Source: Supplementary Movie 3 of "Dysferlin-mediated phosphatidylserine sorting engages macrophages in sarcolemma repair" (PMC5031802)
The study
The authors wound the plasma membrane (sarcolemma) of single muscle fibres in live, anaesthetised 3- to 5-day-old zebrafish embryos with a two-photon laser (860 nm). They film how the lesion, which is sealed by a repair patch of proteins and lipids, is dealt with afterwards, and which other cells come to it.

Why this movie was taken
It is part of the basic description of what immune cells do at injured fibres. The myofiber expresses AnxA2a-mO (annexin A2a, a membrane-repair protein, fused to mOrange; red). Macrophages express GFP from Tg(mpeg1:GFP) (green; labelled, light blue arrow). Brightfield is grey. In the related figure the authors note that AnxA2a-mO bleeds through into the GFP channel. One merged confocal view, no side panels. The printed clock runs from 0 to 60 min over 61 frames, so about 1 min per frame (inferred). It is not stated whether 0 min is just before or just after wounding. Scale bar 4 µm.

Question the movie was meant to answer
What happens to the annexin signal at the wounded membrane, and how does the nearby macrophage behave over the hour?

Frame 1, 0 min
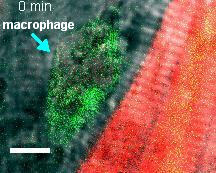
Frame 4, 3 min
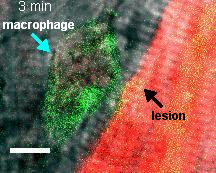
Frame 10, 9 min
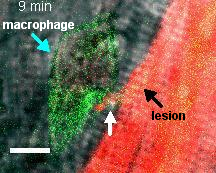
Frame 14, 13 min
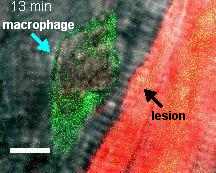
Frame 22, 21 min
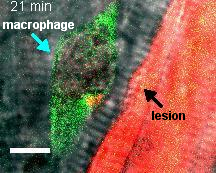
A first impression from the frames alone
The macrophage reaches the wound before any annexin leaves the fibre. Seen and noted: GFP-channel signal rises in the annexin-poor gap from about 3 min, and the first annexin strand appears only at 8 min along the same path, then ends on the macrophage as the gap signal falls. That order suggests active pulling rather than capture of shed debris. Directional sensing within about 1-2 min of wounding would be fast for a resident cell. The cue (phosphatidylserine, ATP, peroxide or touch) is a guess, and the single plane and noise leave the process imperfectly resolved.

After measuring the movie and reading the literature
Macrophage spans the gap before removing annexin
In one movie, a macrophage already lying about 1.5 micrometres from a muscle fibre closes the gap and spreads along the wounded side within one to two minutes of the first visible wound change, about five minutes before the first thread of repair protein crosses to it; in the second of the two transfers in that movie a comparable early contact was not seen.

What cannot be tested comes first. There is one cell in one movie, without z-stacks, force measurement or cue blockade, and early contact clearly precedes annexin transfer in 1 of 2 transfers. Neither other movie opened can test it.

A muscle fibre plugs a small membrane hole with a patch containing annexin, and macrophages later eat part of it. Did this macrophage touch the wound before annexin crossed? In the first transfer, yes. The cell began about 1.5 µm away. Green signal in the gap rises at frame 3, when the lesion first shows, and exceeds its baseline maximum in exactly frames 3-9. The measured gap is closed by frame 4 and, apart from a noisy frame 5, stays closed to frame 9. Contact spans up to roughly 5-6 µm of fibre edge, so it is a broad protrusion rather than a feeler. Annexin clear of the fibre is absent in frames 1-8 and appears in frame 9; the same detector finds the second transfer. Transfer close to the fibre may start at frame 8.

Bleed-through fails, because detached annexin adds no measurable green. Lesion glow fails as the full cause, because the gap is mostly dark at similar lesion brightness later. There is no reversible focus jump, although a small z change is possible. Figure 1, in separate channels, shows GFP on the patch at 240 s with an empty red gap.

The second transfer (frames 19-20) differs: no wide bridge, and contact over only 7-10 rows starting about one frame earlier. Frames 32-36 show weak contact-like green with no strand noticed, which may be glow. The fibre also bulged about 0.6 µm towards the macrophage, so part of the closure is not the macrophage's doing.

What is seen is early contact, then transfer with withdrawal. What is untested is pulling, the cue and direction. Pulling is plausible because withdrawal and strand movement coincide and the authors saw no spontaneous patch loss, but capture of material from another plane remains open.

The source paper reports ingestion and pictures the contact; its peer-review Figure D shows a macrophage settling on a lesion before leaving with the patch, and 'scanning time' implies contact first. Supplementary Figure 2 concerns dead fibres. Rapid macrophage extension to laser microdamage is known, in cornea within 5-10 min (PMC9939765). What remains is a minute-scale, single-event description on one living fibre: real, modest, and largely visible in the published figure. Many events with fast z-stacks and a spectrally separate annexin would settle order and pulling.

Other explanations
(a) Annexin-mO bleed-through: 0.04 for the gap. Detached annexin in frames 19-20 (R-B 90-107) has G-B 11-16, like neighbouring pixels (12-16); the gap in frames 6-8 has G-B 46 at R-B -12 to 1. Bleed-through remains likely for much of the yellow inside the fibre.

(b) Glow from the lesion: 0.05 as the full cause. At similar lesion green (39-44) the gap is 12-16 in frames 16, 32, 33 and 23 in frame 17, against 44-47 in frames 4, 8, 9; a fitted slope predicts 15-27. Glow may explain the weak contact rows in frames 32-36.

(c) Focus or stage shift: 0.06. Drift below 0.5 px in frames without the added arrow; brightfield away from the lesion shows no reversible jump. Against this dismissal: similarity dips somewhat from frame 2 to 3 (0.99 to 0.94 above the gap, 0.98 to 0.89 far left), so a small z change is not excluded.

(d) Fibre bulging into a passive neighbour: a partial contributor, about 0.6 µm of the roughly 1.5 µm.

(e) Strand shed in another plane and then captured: 0.3, open. The authors' reply that patches never dissociated on their own argues against it.

(f) Random probing that coincided with wounding: 0.2, open; only two frames before visible change.

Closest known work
Nearest opened: PMC5031802 (the source). Same event; contact is pictured and ingestion reported, and Fig. D gives contact-then-uptake at 30 min resolution in another animal. Left as new: the minute-scale order, contact width and duration in a single fibre.

PMC9939765 (opened in passages): resident corneal macrophages extend pseudopodia towards laser microdamage in 5-10 min without moving the cell body, plateauing at 30-40 min. Same kind of response; different tissue, ex vivo, slower, no repair-material transfer.

PMC6474841 (Uderhardt 2019): not openable; known from the account in PMC9939765: macrophages extend processes around microlesions.

PMC5783715, PMC6916289 (abstracts only): microglial processes target damage. PMC8850298, PMC7956485 (abstracts only): trogocytosis needs contact.

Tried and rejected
Bleed-through, lesion glow and whole-field drift or focus were rejected as sufficient causes of the gap GFP. Phase-correlation values of about 17 px (frames 13, 18-21) and low-gap brightfield values (frames 9-13, 18-21) were discarded because an added white arrow lies there. GFP reach past the fibre edge (col 141-150) was not used, as it merges with lesion bleed-through. A general 'process first' rule was rejected: 1 of 2 transfers. The contact score was repeated at thresholds 15-30: the first episode survives all, the frames 32-36 signal mostly does not, and a small contact in frames 18-23 does.

